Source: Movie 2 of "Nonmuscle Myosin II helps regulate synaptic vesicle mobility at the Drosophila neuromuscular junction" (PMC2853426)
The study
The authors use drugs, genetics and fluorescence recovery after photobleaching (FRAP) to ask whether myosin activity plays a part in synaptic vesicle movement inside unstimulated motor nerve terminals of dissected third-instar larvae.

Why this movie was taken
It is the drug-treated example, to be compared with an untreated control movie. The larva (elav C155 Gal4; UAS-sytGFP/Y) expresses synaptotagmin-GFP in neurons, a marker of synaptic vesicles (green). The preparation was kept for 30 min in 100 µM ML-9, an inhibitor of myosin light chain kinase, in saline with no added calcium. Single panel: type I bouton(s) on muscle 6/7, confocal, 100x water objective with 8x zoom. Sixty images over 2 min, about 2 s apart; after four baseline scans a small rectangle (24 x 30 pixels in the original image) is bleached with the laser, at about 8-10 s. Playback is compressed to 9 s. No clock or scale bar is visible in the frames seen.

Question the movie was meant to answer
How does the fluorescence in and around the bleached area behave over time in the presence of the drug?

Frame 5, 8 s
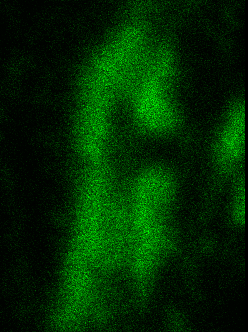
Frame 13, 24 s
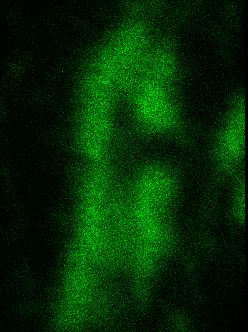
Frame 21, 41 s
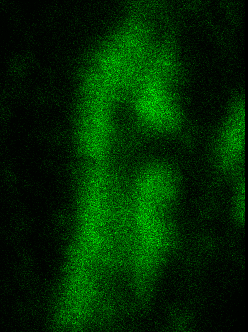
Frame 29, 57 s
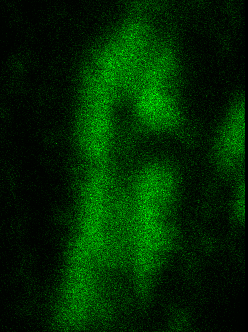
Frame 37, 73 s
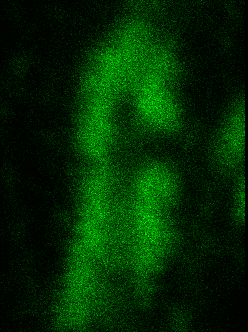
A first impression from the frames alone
Vesicles in ML-9 barely exchange across the bleached stretch for almost two minutes. Seen: the gap stays dark across the full width of the limb from 8 to 120 s, the two labelled stumps never join, and no front or moving cluster enters from either end or from the core. The earlier notes put recovery at about a tenth of the lost signal, against about two thirds in the untreated companion movie. Established: vesicles in unstimulated fly terminals are described as mobile in other work. Inference: most vesicles are confined locally here, through lost actomyosin stirring, stronger tethering, or an effect of ML-9 on other kinases or on energy supply. One bouton per condition cannot decide between these.

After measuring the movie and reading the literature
Drug-treated bouton leaves vesicle gap unfilled
In the one drug-treated fly nerve ending filmed, a bleached gap in the band of synaptic vesicles regained only about a tenth of its lost light in two minutes, an extreme example of the slowing the authors already reported.

The deciding tests cannot be run from these files: there is one ML-9 movie, no washout, no ML-9 on myosin-depleted terminals, and no measure of energy supply. What can be judged is how one bouton behaved.

A resting fly motor terminal holds its synaptic vesicles in a band around a dim core. In the untreated bouton, label moves along that band and a bleached gap fills. In the ML-9 bouton (1 of 1) it hardly does. After correction for drift and fading, the gap rose from 0.285 to 0.354 of its starting brightness, a tenth of the lost signal, against 0.63 in the control. Other mask sizes, other references and a two-pixel misalignment keep it between 0.08 and 0.13, and artificial refilling added to the movie was detected. The gap stayed 35 to 37 pixels wide while the control's spread from 38 to 65.

Parts of the first account need narrowing. There is a small steady rise, so exchange is low, not absent. Whether label enters from the lower end cannot be settled, because that difference is within alignment error. Clusters of about 15 to 20% brightness or more are excluded; dimmer ones are not. A neighbouring bouton fell to half its brightness, so the view changed, though this bouton's own limbs kept 0.95.

Is the drug responsible? The paper's groups, not this movie, support that: 20 boutons at 100 uM, with slowing at 50 and 100 but not 10 uM. Yet the 100 uM average recovers nearly two fifths of the lost signal by my reading. This bouton is much poorer than its group, so 'vesicles in ML-9' in the title is too wide. One of the four other movies, with extra myosin II and no drug, recovered only 0.12; knockdown gave 0.27. Variation within genotypes is wide.

Mechanism is untested. Strong loss and excess of myosin II both slow vesicles, mild loss speeds them, and ML-9 only slows. Lost myosin activity, tethering, other kinases and energy supply all remain, as the first reader said.

None of this is new. The paper reports the effect, cites this file as its example, prints this bouton in Figure 3A and plots the group in Figure 3B. Its laboratory later found the opposite change in myosin VI mutants. What remains is re-measurement: unchanged gap width and an example more extreme than its average. The useful next step is to plot every bouton's recovery and give ML-9 to knockdown terminals.

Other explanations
- Ordinary bouton-to-bouton variation adds to the extremeness: 0.6. For: recovery index SDs are 23.3 to 37.4 points across genotypes; 1 of 4 other movies, without drug, is nearly as poor; this bouton is below its group mean. Against: it cannot produce the group dose response.
- Other kinases or energy supply hit by ML-9: 0.4, untested. For: the paper calls ML-9 a general myosin inhibitor and finds no speeding at low dose, unlike mild myosin II loss. Against: strong knockdown also slows.
- Stronger tethering or altered actin: 0.3, untested; FRAP cannot separate it.
- Focus or tilt change hiding refill: 0.15. For: neighbour falls to 0.49. Against: this bouton's limbs stay at 0.95 and the gap is dark from the first post-bleach frames, before most of the change.
- Laser damage in the box: 0.1. For: deepest bleach of the five (0.285). Against: control bleached to 0.353 by the same protocol and refilled.
- Limb shape or size: 0.15. Bleach widths are similar (32 to 40 px) but boutons were not matched in shape.

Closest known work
- PMC2853426 (source, opened): nearest. Same bouton, same conclusion. Left over: only the single-bouton numbers and the unchanged gap width, which are re-measurement rather than a new finding.
- PMC4111356 (opened at passages): same laboratory and bleach size at fly terminals; myosin VI mutants recover faster. Opposite direction, no ML-9.
- Jordan et al., cited by the source as agreeing that myosin light chain kinase inhibition reduces vesicle mobility; not found in searches, not opened. Nunes et al., cited for mobile vesicles here, not opened.
- PMC7429486 (abstract opening only): mobility of 45 synaptic proteins in hippocampal boutons; background.

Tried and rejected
- Fixed unaligned box: 0.163, inflated by drift.
- Entry from a particular end: first measured without fading correction, then corrected; the end-to-end difference is within 2 px alignment error. My earlier reading that there was no inflow from either end is withdrawn as unresolved.
- Moving clusters: none of about 15-20% brightness or more; weaker ones not excluded.
- Diffusion constants: rate and mobile fraction trade off, and pixel size was inferred, so none is claimed.
- Comparing scan fading between movies: power (5 or 10%) not stated per movie.
- Correction: the SD range across genotypes is 23.3 to 37.4, not 24.6 to 37.4.

